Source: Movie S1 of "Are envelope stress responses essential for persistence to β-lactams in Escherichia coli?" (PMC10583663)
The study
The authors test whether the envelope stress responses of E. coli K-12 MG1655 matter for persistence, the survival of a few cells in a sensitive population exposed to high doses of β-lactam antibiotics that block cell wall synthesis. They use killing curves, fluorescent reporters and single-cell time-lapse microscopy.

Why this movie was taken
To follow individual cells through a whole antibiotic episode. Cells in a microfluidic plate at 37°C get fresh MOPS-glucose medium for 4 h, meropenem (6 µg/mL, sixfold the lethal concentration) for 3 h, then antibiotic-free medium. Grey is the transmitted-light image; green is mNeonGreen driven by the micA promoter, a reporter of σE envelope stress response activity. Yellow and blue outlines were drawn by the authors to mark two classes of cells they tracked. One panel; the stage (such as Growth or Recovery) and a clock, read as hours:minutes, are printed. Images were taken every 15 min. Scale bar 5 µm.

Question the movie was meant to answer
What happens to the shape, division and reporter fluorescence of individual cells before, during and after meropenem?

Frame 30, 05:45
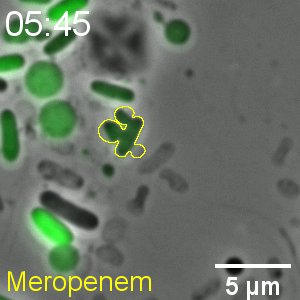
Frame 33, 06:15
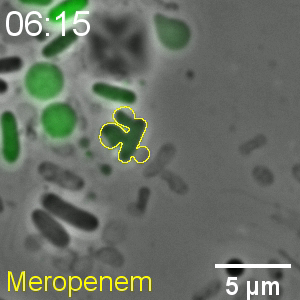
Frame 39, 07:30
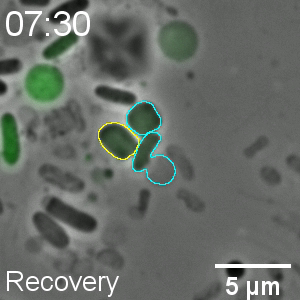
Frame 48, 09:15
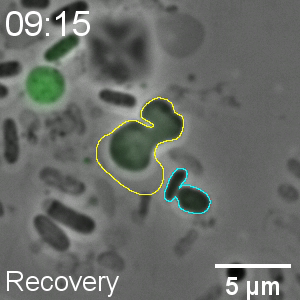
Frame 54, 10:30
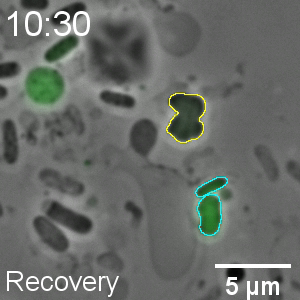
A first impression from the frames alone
Survival through L-form-like fragmentation: narrow necks appear to isolate living compartments from rupturing neighbours. Seen: one cell makes several lobes by 05:15-05:30 and appears as three bodies by 07:15. One lobe then lyses, another expands about threefold, becomes a dumbbell and breaks by 10:00, while its compact end fragment stays intact and grows. Known: wall-deficient bacteria can divide by membrane deformation without FtsZ. Inference: repeated irregular fission gives several chances that one compartment inherits a chromosome and a sealed membrane. Persistence would then be a property of fragments rather than cells.

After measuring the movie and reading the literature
One fragment of a shattered bacterium refounds the colony
After meropenem, one misshapen E. coli cell broke into pieces, and one small piece that parted from a bursting body kept its contents and founded a colony, as the authors already show; whether a narrow neck had sealed it off beforehand cannot be told from this movie.

Two things cannot be settled here. There is no label for DNA, FtsZ, membrane or wall, and the one test of sealing that the movie allows failed its control. The reporter dip across the survivor's neck at 09:45 (0.86 of the lobes) lies among pairs drawn as separate (0.40-0.87) and bodies still joined (0.80-1.00). Whether narrow necks isolate living compartments is therefore open.

What is seen is one cell, once. In meropenem it turns from a rod into a lobed cluster at 05:15 and remains one body until the drug is withdrawn at 07:00; at 07:15 it is three bodies. The top piece drifts free and bursts by 08:00. The left piece swells about sixfold, not threefold, becomes a dumbbell and breaks between 09:45 and 10:00. The third, a thin rod, pushes cytoplasm into a pale bulge; that part hardly grows, brightens from 11 to 199 units, then loses its signal. Of five pieces in all, one founds the colony.

At the break, the compact end, a fifth of the body by area, keeps its size (851 to 827 px) and reporter (11 to 11). The adjoining part falls from 15 to 5 to 2, which is background, so an open compartment would have been noticed. The survivor was thus closed by 10:00. Its neck was over 1 um wide at 09:15-09:30 and 0.5-1.0 um, depending on cut-off, at 09:45. Sealing before the rupture and sealing with it are about equally likely. The other burst piece was already detached and says nothing about necks. The first separation coincides with medium exchange, when a spheroplast and a neighbouring rod also lost signal, so flow or osmotic change may have contributed.

No second movie exists. By eye, 6 of 25 persister curves in Fig. S4, including this cell, fall sharply in recovery, and Fig. 4c shows another large abortive part with a small survivor. Other persisters are drawn as rods dividing normally, which speaks against persistence being generally a property of fragments.

The paper already shows the main point: this is its persister I, with abortive daughters in blue, scission in the text and a comparison with L-forms. Irregular division of wall-less E. coli and return to rods are known, and Listeria work shows that thin connections can carry cytoplasm. What is left is a single measured detail: an end lobe kept its contents while the body it had been part of leaked. Membrane-labelled imaging every minute would give the order of events.

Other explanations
1. Sealed beforehand by a septum or membrane within the neck (first reader). About 50%; evidence above. Not excluded by any measurement here.
2. Scission itself tore the large body (failed division). For: both fall in one interval. Against: nothing decisive; a version of late closure.
3. Medium exchange at 07:00 helped the first separation. For: three bodies appear in the first step after the switch, when 2 of 5 scored bodies lose most signal and the neighbouring rod falls from GR 48 to 11, visible by eye. Against: the same count gives 1-2 losses in other steps, 4 of 6 at 10:00 mostly from the rupture itself, and field shift is only 0.8 px. The automatic count missed the neighbouring rod, so it is incomplete. About 35%; does not bear on the 10:00 break.
4. FtsZ-driven division in recovery. For: drug gone; FtsZ sits at constrictions of regenerating E. coli giant protoplasts (PMC6463199). Against: nothing in the movie. About 45%, untested.
5. Tracking or outline error. Against: area, shape, position and GR of the end lobe match across the break in masks that leave out outline pixels. Under 3%.

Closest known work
NEAREST: PMC10583663 (opened), the same cell with scission, abortive daughters and L-form comparison. Left as new: only the measurement, in one event, that the surviving end kept area and reporter while its neighbour leaked.
PMC4244569 (passages opened): E. coli L-forms deform, protrude and separate without the division machinery, in osmoprotective medium with wall synthesis blocked; here separation follows drug removal.
PMC7991099 (passages): E. coli under beta-lactams in a microfluidic device deform, divide at random positions, many lyse, some return to rods on drug removal; hypertonic medium, not persisters.
PMC5123018 (passages): Listeria L-forms; photobleaching shows cytoplasm passing through connecting strands, and only vesicles receiving chromosome and essentials are proposed as viable. The general idea of the finding, and a warning that thin necks can be open.
PMC6463199 (passages): E. coli giant protoplasts regenerate by irregular division (5.9% deform and divide), FtsZ at constrictions.
PMC10602287 (passages): recovering V. cholerae spheroplasts first remove one-sided excess periplasm.
PMC9603335 (passages): pathogenic E. coli L-forms under meropenem revert on withdrawal.

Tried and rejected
Reporter dip as a test of open against sealed necks: run with separated and joined controls, ranges overlap, so rejected; my earlier reading that the neck was probably still open is withdrawn. Some control positions lie on drawn outlines and the dip there is interpolated, which weakens the controls too. A single neck width: rejected, it changes twofold with the cut-off at 09:45. Equal reporter in lobes as proof of exchange: rejected, recently sealed lobes would match, and lobe thickness changes brightness. Bleaching as cause of loss at the break: rejected, halves of one body differ. Splice or drift: rejected. Nucleoid content: not testable; the reporter is on a single-copy plasmid, so expression in the non-growing piece does not show a chromosome. Automatic masks beside the bright blue piece are contaminated by glare and were not used.

